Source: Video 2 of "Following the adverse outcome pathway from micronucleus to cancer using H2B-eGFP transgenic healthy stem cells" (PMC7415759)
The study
The authors use KCB, a non-tumour stem cell line from koi carp (Cyprinus carpio) brain, to test chemicals for genetic damage. They expose the cells to known carcinogens and other compounds and look for micronuclei and other changes of the nucleus, without fixing or staining.

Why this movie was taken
It is part of the basic description of the live imaging, in which nucleus and cell body are viewed together in the same living culture. The cells constitutively express histone 2B fused to eGFP (green, marks chromatin and so the nucleus), shown over a grey transmitted-light image of the cells. Single panel. Time-lapses in the study were made at up to about 72 h on IncuCyte or Cytation 3 instruments; which was used here, any treatment, the frame interval and the scale are not stated, and no clock is visible in the frames supplied.

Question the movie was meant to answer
Can the condition of each individual cell be judged over time from its nucleus and its cytoplasm?

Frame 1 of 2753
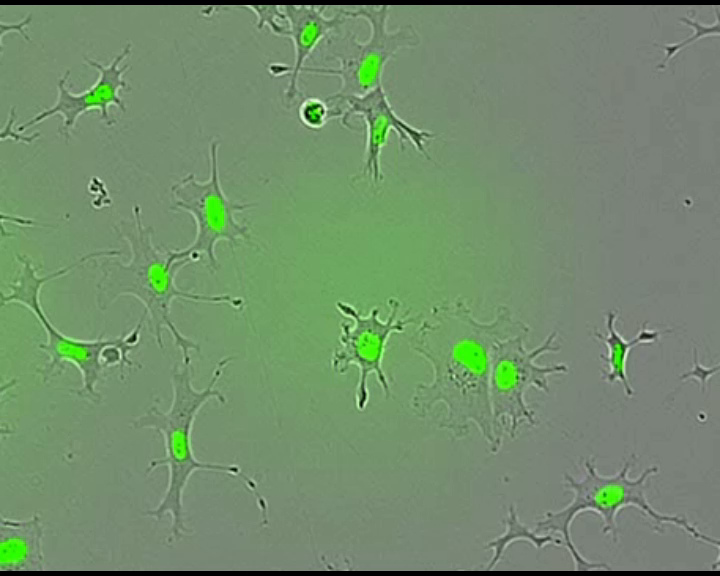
These are koi brain stem cells growing as a sparse, adherent culture, and each one can be read through two compartments. H2B-eGFP is built into nucleosomes, so it reports where the chromatin is and how it is packed. Transmitted light shows the cell body, which actin, microtubules and adhesions hold spread against its own contractile tension. A healthy cell should stay spread in interphase, then round up, condense and divide its chromosomes. Lagging chromosomes or fragments would end up as micronuclei. The experiment asks whether both views together reveal each cell's condition; any treatment is unstated.

Most cells are now in interphase, with smooth oval nuclei containing small H2B-poor spots, probably nucleoli. Their bodies are pulled into concave arcs between branched, anchored processes, as expected for cells under tension with few neighbours. Two touching cells are much more broadly spread, and the larger-nucleus one holds granules beside its nucleus, possibly lysosomes or other vesicles. Near the upper cluster, one small, refractile, rounded cell has clumped, uneven chromatin; its size favours apoptosis over mitosis, but one frame cannot decide. A few star-shaped bodies show no H2B signal, so they may be anucleate fragments or cells with a silent reporter. No clear micronucleus is visible. The diffuse haze is background, not chromatin.

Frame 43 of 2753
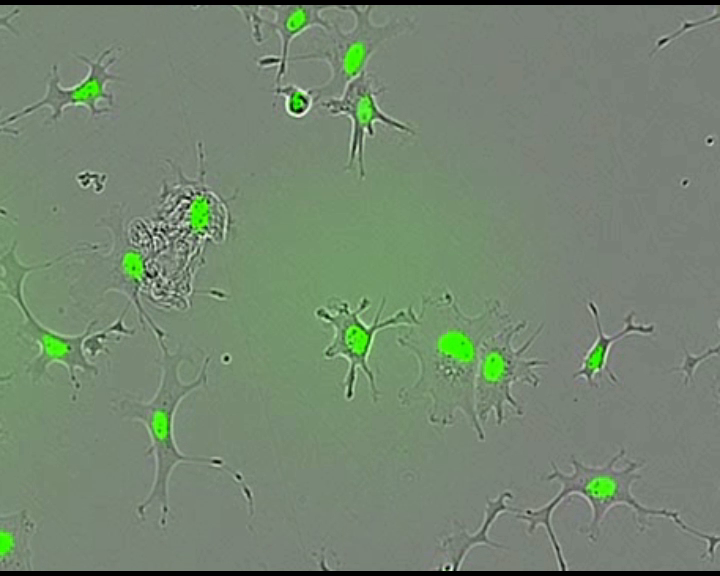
The culture is still in interphase, and the cells are testing their surroundings with actin-driven extension and retraction of processes while their H2B-labelled nuclei stay largely unchanged. The central star-shaped cell has rearranged its arms and now reaches the broad neighbour, and the nucleus-less body near the bottom has lengthened, so it is still motile whether or not it is a true fragment.

The dense tangle over the two connected cells appeared abruptly and shifted soon afterwards. It is probably floating material that settled on them, since their outer processes persist beneath it and both nuclei remain single and in place. Their mottled chromatin may be optical distortion by this material, so I would not call it blebbing or fragmentation.

My leaning toward apoptosis in the small rounded cell is weaker: a short projection now leaves its edge and its H2B looks less scattered. It could be re-attaching, although a dying cell's bleb or a neighbour's process remains possible. No division or micronucleus is evident.

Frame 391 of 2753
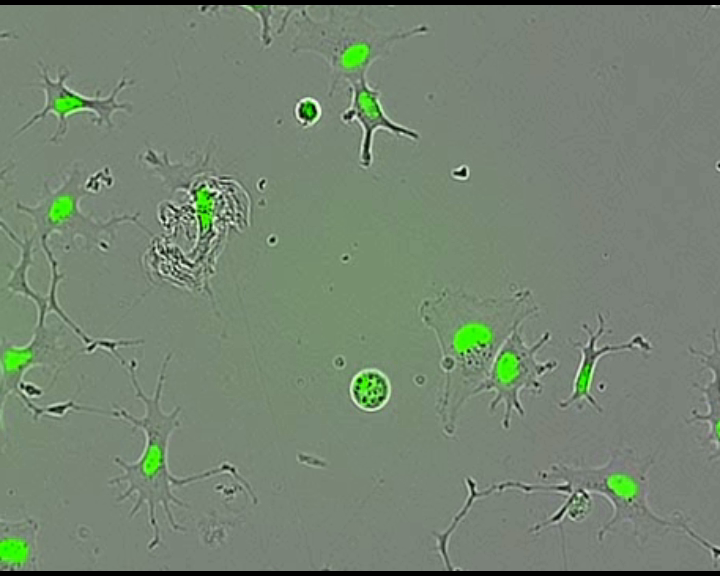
The central star-shaped cell most likely tried to divide, failed, and began to die. After creeping against its broad neighbour it pulled in its arms while its H2B condensed into a compact bar, about two-thirds of the former nuclear area. The signal then stretched across the bar's axis and entered two lobes, as in anaphase and furrowing. Instead of re-spreading, the cell blebbed violently, one bleb carrying no H2B, and the lobes flowed back together into one detached, refractile sphere with H2B around many dark holes. Failed cytokinesis fits best; a shrinking nucleus torn apart by blebbing in a dying interphase cell remains possible.

The small rounded cell extended a projection and lost it again without spreading or dividing, so it may be dying or only poorly attached.

Elsewhere the cells remain motile. One cell walked out from beside the tangle with a smooth single nucleus, supporting optical mottling there, and its former partner still spreads a thin margin under the material. The spindle cell's nucleus lengthens and shortens with its body, probably through cytoskeletal forces.

Correction: the lower "nucleus-less" body is probably a process of a cell whose nucleus briefly appeared at the field's edge.

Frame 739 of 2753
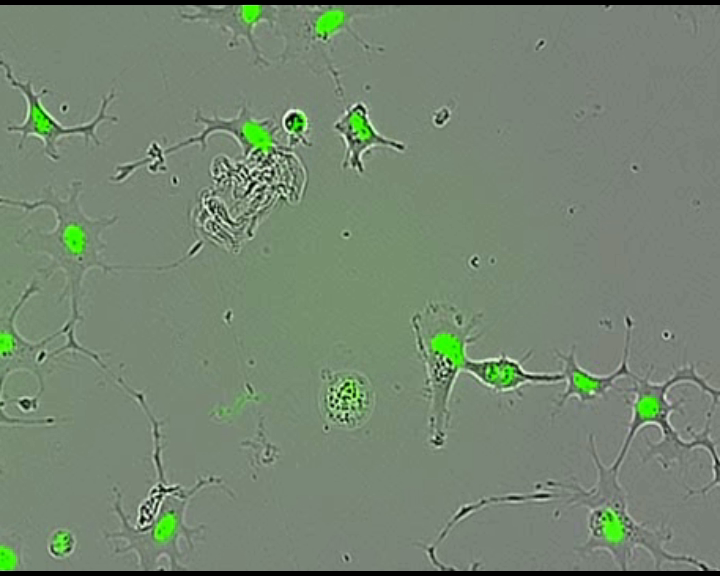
The broad cell's smaller partner has entered mitosis without letting go of its neighbours. The spindle cell first contracted, then sent a process to it, and the partner gathered into a spindle-shaped body between two anchored ends. Its H2B shrank by about a third into a bar lying across that body, as a metaphase plate does seen edge-on, and the signal is now parting into two sets, which would be the start of anaphase. A migrating cell has joined this chain.

The detached central sphere is failing as a cell: it swelled, lost its refractile rim and became coarsely granular, and its H2B signal fell by more than half while living nuclei kept theirs. Neither lobe re-spread, so death is now firm. In other cultured cells, uncleared apoptotic cells end in a similar swelling, secondary necrosis (PMC5216131). A drifting H2B-like thread may be chromatin from a lysed cell, though fluorescent debris is possible.

The cell under the tangle crept out with a smooth, single nucleus, confirming that its mottling was optical. The vesicle-filled body beside the lower cell gave way to granules around that cell's nucleus, possibly by uptake or overlap. The small rounded cell again bears short projections, so a call of death there is less secure.

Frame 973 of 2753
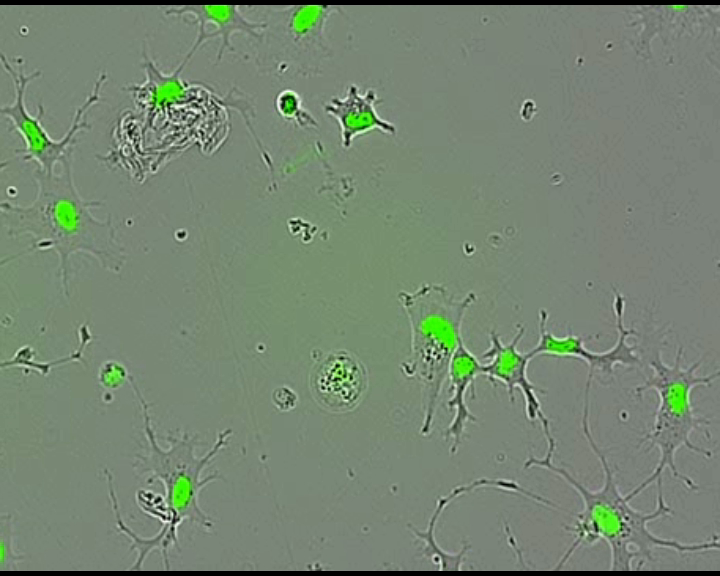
The broad cell's smaller partner has completed its division. The two chromatin sets moved apart along the stretched body, a furrow pinched the cytoplasm between them, and each nucleus grew smoother and larger again inside a small cell. The daughters were at first joined by thin cytoplasmic strands, then put out their own processes. Neither shows a clear micronucleus, and no chromatin bridge joins them.

The daughters re-spread quickly, probably through renewed actin protrusion and adhesion. One now reaches the lower cell, while the spindle cell has lost its broad link to the star-shaped neighbour and its nucleus lies flattened along the body.

The swollen sphere stays granular and its H2B dims slowly, as chromatin breaking down or leaking from a dead cell would. A small rounded cell with uneven chromatin drifted in and lodged beside the tip of a living cell's process. It is probably a loose dying cell, with no engulfment visible.

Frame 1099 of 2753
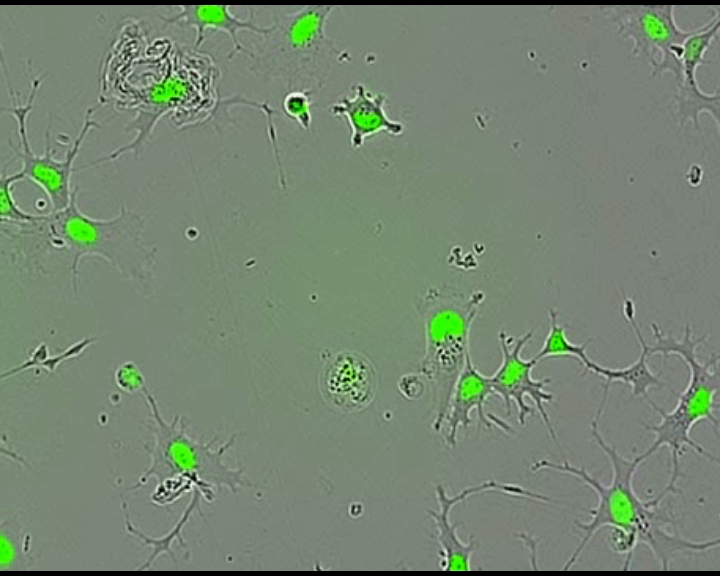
The motile cells are reworking a network of contacts, and nuclei follow the pulls. The spindle cell's broad distal end met the star-shaped neighbour, while its arm toward the presumed daughters stayed thin. Its flattened nucleus then became compact and triangular, as expected if tension now comes from several directions. Both daughters keep separate, single nuclei and put out new processes, which supports the division call; the arm toward the lower cell thinned to a thread.

In the broad cell, packed granules abut a flattened side of the nucleus and probably press on it. The lower cell's granules now sit in a rounded body beside its nucleus, possibly a large vacuole or an overlying dead remnant.

The swollen sphere has not recovered. The small rounded cell gained and lost projections without re-spreading, as a blebbing, dying cell might. The long curved process near the bottom now leads to a nucleated cell, so that body is not an anucleate fragment.

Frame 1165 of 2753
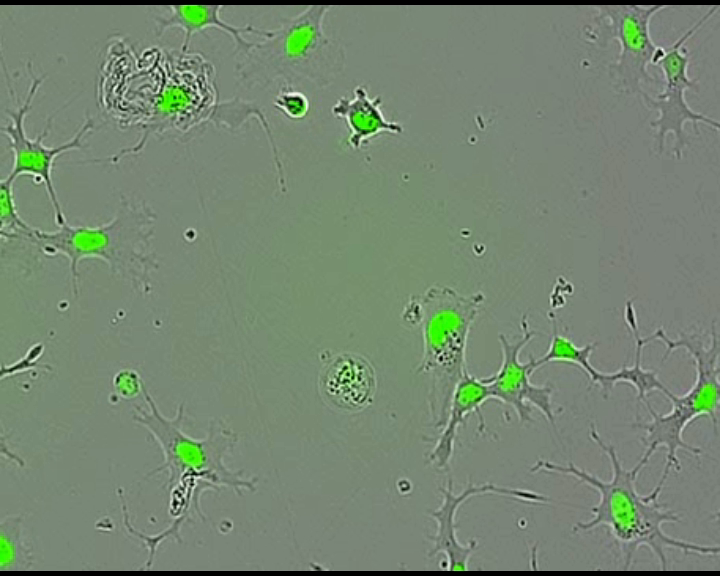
The interphase cells are trading broad contacts for narrow tethers, and their nuclei take up the changing tension. In the left-hand cluster, the upper cell has withdrawn from its broad neighbour until one thin arm still reaches it. Its nucleus now lies crosswise between its arms, and the neighbour's has lengthened along the body, probably through actomyosin pull. The spindle cell's broad end narrowed and branched into fingers, then regained a slender link to the star-shaped cell, so that contact is dynamic.

The lower cell's rounded body persisted, then gave way late to scattered granules against and partly over a single nucleus. Vacuole breakdown or digestion of engulfed remains could explain this, but loss of an overlying remnant is equally possible. A vesicular body moved along the broad cell's edge and became smaller and more granular, without visible uptake.

The small rounded cell lost and regrew projections in new directions but never spread. No new division or clear micronucleus appeared.

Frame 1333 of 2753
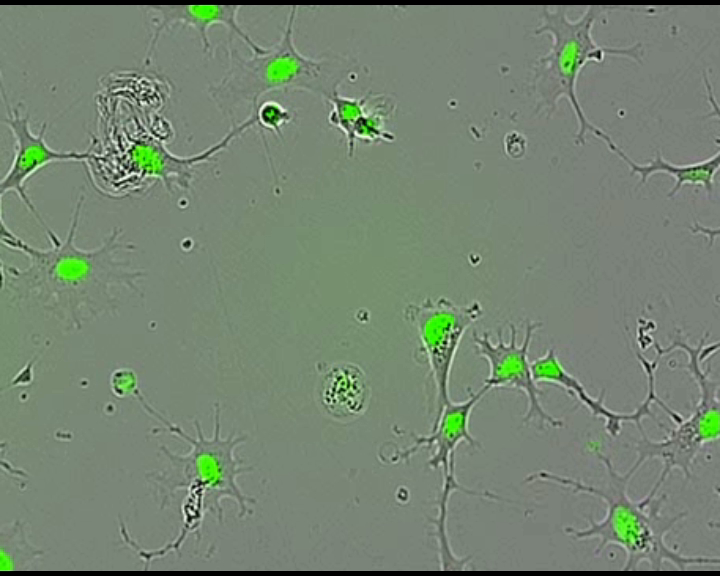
The compact star-shaped cell beside the upper cluster has divided. It drew in its arms and rounded up completely while its H2B contracted into a small compact mass. That mass then stretched, and within a few frames two touching round bodies stood in its place, each with H2B signal and a furrow between them. They blebbed and are now growing short processes and thin margins. This is mitotic rounding, cytokinesis and renewed adhesion, although no plate was seen edge-on. The lower daughter's signal is smaller and looks broken, so I cannot exclude missegregated chromatin or early damage. The nearby rounded cell still shows uneven chromatin and has neither spread nor divided.

The cell under the tangle drew its broad margin into a tapering cord that now reaches that rounded cell, and its other side meets the left neighbour's arm. The material shifted and folded as this cell moved, so it probably sticks to it. Its nucleus stays single but mottled, probably still through the overlying material.

The broad cell narrowed into a wedge with a tail toward the earlier daughters, while granules still indent its nucleus. The swollen sphere makes no recovery.

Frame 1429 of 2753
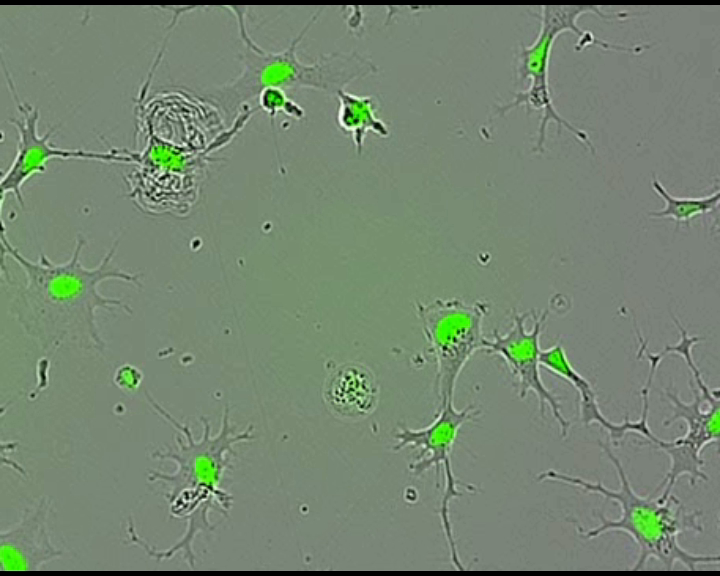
The two daughters beside the upper cluster have piled onto each other rather than spreading apart. They became one compact, refractile outline with blunt projections, but H2B still lies in two adjoining clumps of unequal size, so overlap of two cells explains this better than fusion. A reversal of incomplete cytokinesis cannot be excluded from one view, and the smaller, patchier clump could belong to an unhealthy cell.

The upper-right cell lost its thread to its neighbour, narrowed, and its nucleus lengthened along the body. A floating vesicular body reached its edge and now appears as a granular patch in or on its trailing arm. This suggests sticking or uptake, though no engulfing cup is visible.

Beside the broad cell, the many-armed cell's link to the cell below beaded and then broke, while another arm reached the broad cell, so contacts are being swapped. In the lower-left cell, the granular column collapsed into a cluster beside the nucleus, perhaps by inward transport or retraction of overlying remains.

The swollen sphere makes no recovery, and no clear micronucleus is visible.

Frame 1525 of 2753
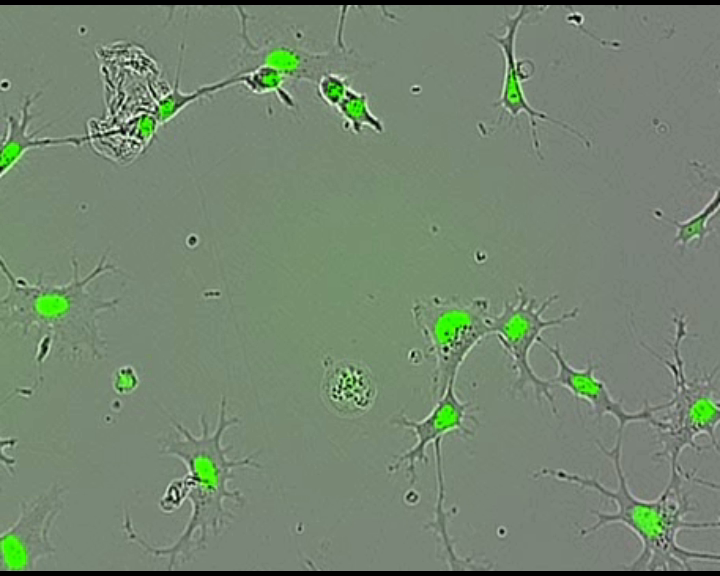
The cell under the tangle has divided while still anchored to its neighbours. Its body gathered into a compact mass as its H2B contracted to about two-thirds of its former area, then stretched, and within about five frames became two H2B-labelled nuclei. A narrow waist now separates two small bodies, one daughter keeping the left tether and the other the right cord. No plate was seen edge-on, perhaps because the material lies over it. No micronucleus is evident, but the material still covers part of one daughter.

The pair beside the upper cluster has moved apart again into two touching bodies, each with H2B, so their merged outline was probably overlap. One has short processes, while the other stays round and refractile, so its health is uncertain.

The spindle cell's nucleus shifted along its body away from the many-armed neighbour and became oval as that contact thinned, probably through cytoskeletal pulling and released compression. The lower-left cell's granular mass now bulges beyond its side, favouring an attached remnant over an internal vacuole. The swollen sphere makes no recovery.

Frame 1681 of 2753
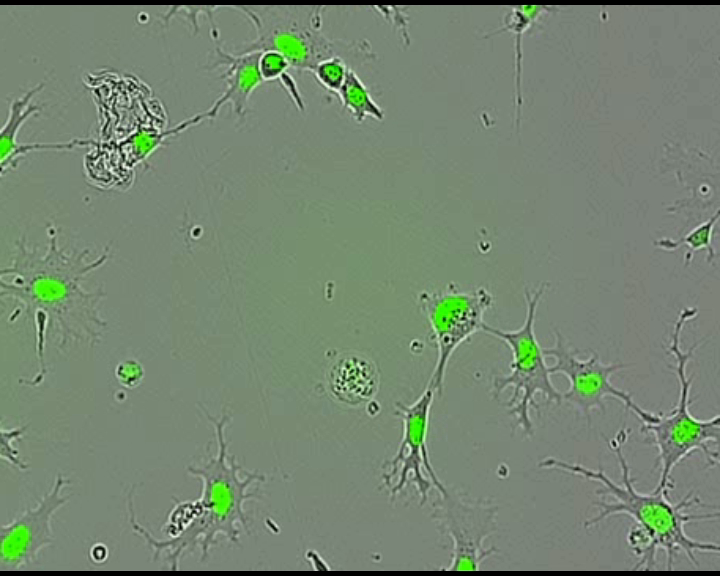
The daughters of the cell under the tangle have become two independently moving cells. One keeps a compact nucleus beside the material; the other crept steadily along the cord to the upper cluster and re-spread with fine processes. A thin, beaded strand still joins them, either a stretched cytoplasmic bridge or a retraction fibre, and it carries no H2B signal that would mark a chromatin bridge. Neither shows a clear micronucleus.

The spindle cell lost its thread to the cell below, whose arm recoiled to a bulbous tip, and it then broadened while its nucleus became rounder, as expected if tension fell. Its many-armed neighbour pulled away from the broad cell, keeping a narrow tether; its nucleus elongated as a fan of protrusions grew on the far side.

The upper-right cell rapidly left the field trailing a long fibre, with the vesicular body still attached, which favours sticking over uptake. The upper cluster's rounded cell is still refractile with patchy chromatin and has not spread, but it keeps one straight, lasting spike, which is more like a holding process than the short-lived blebs of a dying cell.

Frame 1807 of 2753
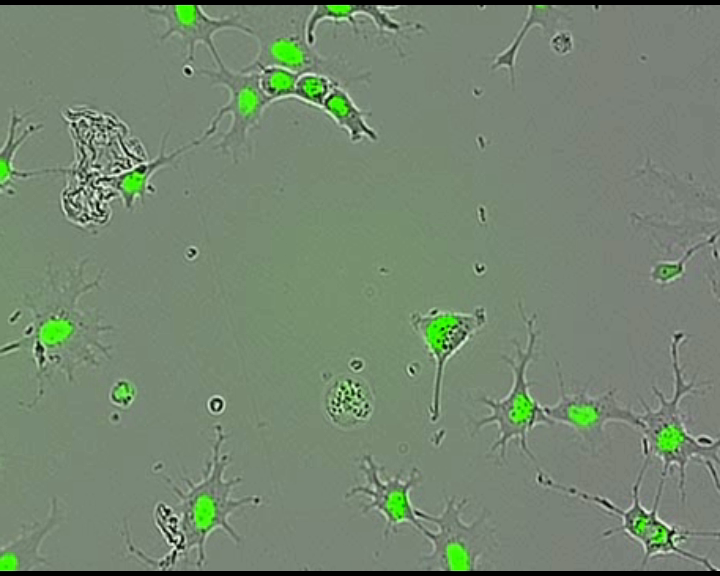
The lower-right cell with many long arms has divided without letting go of the dish. Its H2B condensed into a sharp bar lying across the future axis of division, a metaphase plate seen edge-on; the bar held for some 20 frames, broadened, and split into two sets. Two small adjoining bodies now carry them, with the old processes still attached. A cluster of granules that lay beside the nucleus before division has gone with the lower daughter and could hide a micronucleus there.

The broad cell has lost its neighbours. Its tether to the many-armed cell went first; then the cord to the earlier daughter thinned and gave way. The daughter recoiled into a compact star against the cell below it, its long nucleus becoming shorter, as expected when axial tension is released. The broad cell keeps a blunt tail, and granules still indent its nucleus.

Correction: the upper cluster's rounded cell is alive. It lost its spike and flattened into a taut chain with the daughters of the upper division, its H2B now a more even oval. The swollen sphere makes no recovery.

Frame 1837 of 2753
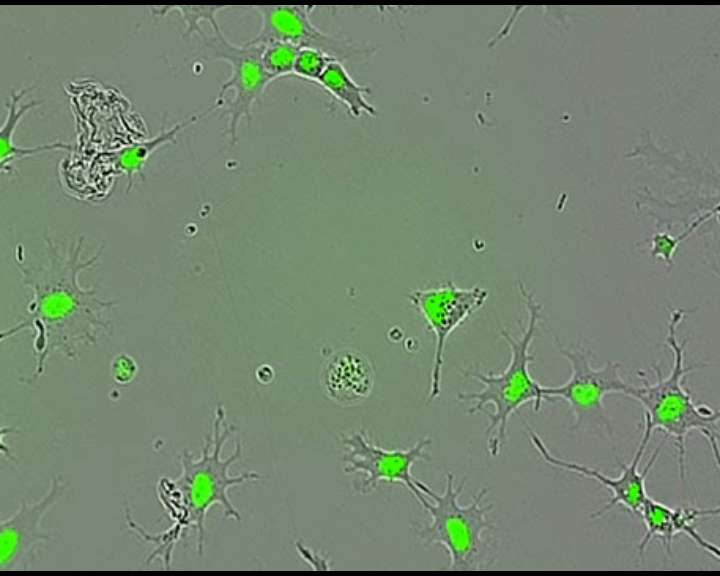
The daughters in the lower right are separating into two cells. Their touching bodies have drawn apart around a narrow waist, each with its own small H2B-labelled nucleus and no visible chromatin bridge. The upper daughter keeps the long arm toward the many-armed cell. That arm has lost most of its beads and become smoother and straighter, perhaps as cytoplasm redistributes or tension returns. The lower daughter keeps the opposite processes, and its chromatin is still uneven. The granular patch on its outer edge was already beside the mother's nucleus, so it is inherited or attached material rather than blebbing, though a micronueclus could be missed under it.

The many-armed cell is shifting its grip: it extends fingers on its free side, while its link to the spindle cell narrows to a taut cord and its contact with the daughter's arm thins or ends. The compact star-shaped cell below the broad cell has stretched sideways, and its nucleus has lengthened along the same axis, as cytoskeletal pulling would do. The broad cell and the swollen sphere are essentially unchanged.

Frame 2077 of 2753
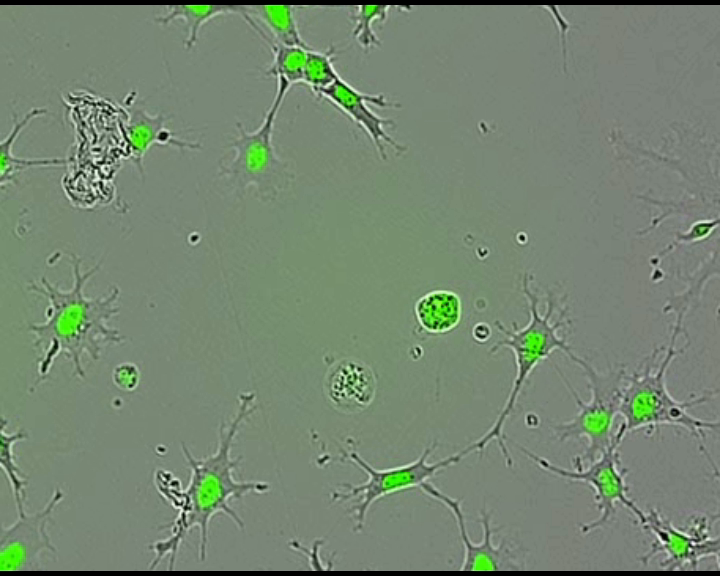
The vesicle-packed broad cell has died or is dying, by sudden collapse and blebbing. It held a wedge shape with a crescent nucleus indented by granules, then within about five frames drew in its corners and its H2B broke into a mottled pattern around many dark holes. The surface bulged into lobes, some containing H2B, before these merged into one refractile sphere, leaving thin retraction fibres where the corners and tail had been. No compact chromatin bar came first and no daughters formed, so this looks like death from interphase, with apoptosis-like blebbing; the packed vesicles may be related to its cause.

The living cells keep regrouping. The many-armed cell moved away from its lower arm, which now meets the compact star-shaped cell; both nuclei lengthened along the pull, and the former's has since shortened. The lower-right daughters drew farther apart on a thin link, each with one nucleus.

The daughter beside the tangle lost its cord to the upper cluster. A dark, H2B-negative body moved from over its nucleus onto its arm, so it is a vesicle or particle, not a micronucleus.

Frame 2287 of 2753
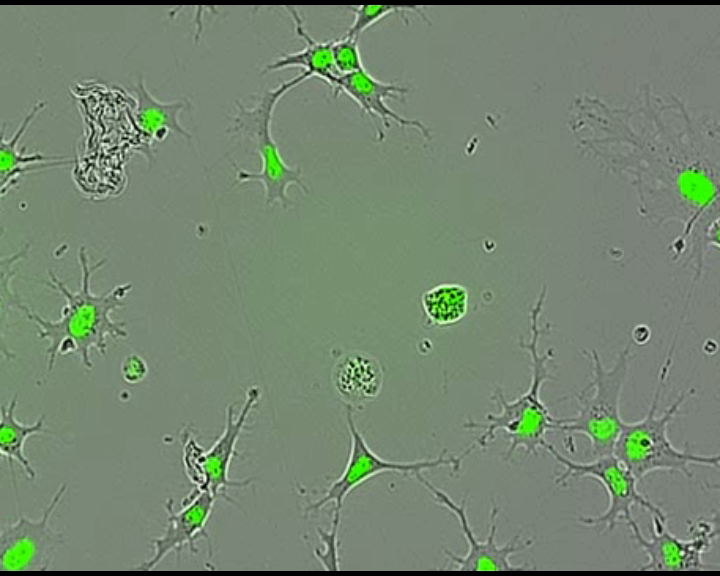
The lower-left cell has divided without detaching. Its body narrowed while the long arms stayed anchored, and its oval nucleus condensed into a bar lying across the cell, a metaphase plate seen edge-on. The bar then split into two sets that moved apart along the body, a furrow formed between them, and two small cells now re-spread around a narrow waist. The attached granular remnant stayed with the upper daughter. No chromatin bridge or clear micronucleus is visible.

The many-armed cell migrated toward the lower-right group. Its lower arm shortened and fanned into fingers as the nucleus moved into that end, leaving a long, beaded trailing process; actomyosin pull from the new front probably drove this. The compact star-shaped cell lost most of that link, and its body became triangular as a new arm grew.

The detached broad cell turned angular and has not re-spread. The thin sheet at the right belongs to a very spread cell whose nucleus has now entered view and covers about twice the area of its neighbours' nuclei; polyploidy is possible, but flattening would also enlarge it.

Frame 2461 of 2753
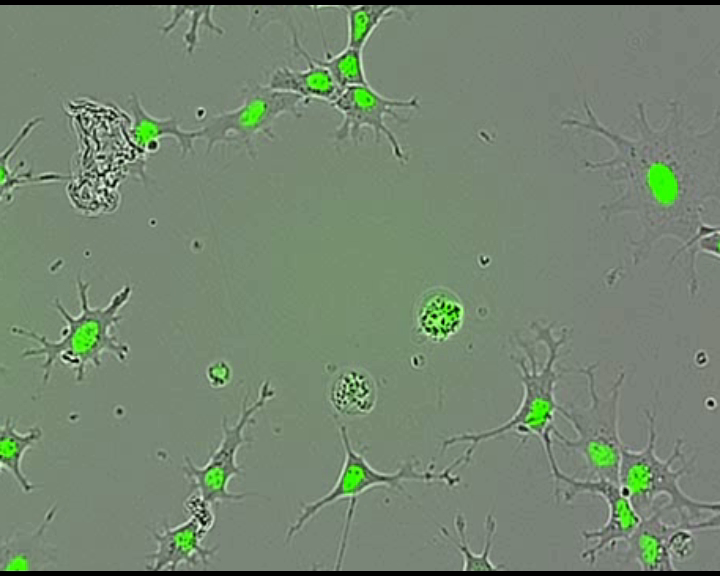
The detached broad cell has now lost its membrane integrity, which makes death the firm reading. It stayed refractile at first, then lost its bright rim as a thin, pale membrane lifted away from the granular H2B-positive core, whose H2B signal dimmed by about a quarter. The earlier sphere passed through a similar loss of rim and signal; water entry through a failing membrane would produce it. Neither re-spread.

The cell hanging from the upper cluster repolarized. It sent a thin arm to the daughter beside the tangle; its nucleus then moved rapidly up to the bend and its old lower end retracted, leaving it stretched between both neighbours. Cytoskeletal pull through the new contact probably moved the nucleus. The many-armed cell reversed too: its beaded trailing process thickened into a branched fan, and the nucleus lengthened toward it.

The lower-left remnant swung around the upper daughter to the waist between the two cells, favouring loose external attachment. The small rounded cell abruptly shifted away, so it is barely adherent. The very spread cell drew its thin margin into tapered arms. No clear micronucleus is visible.

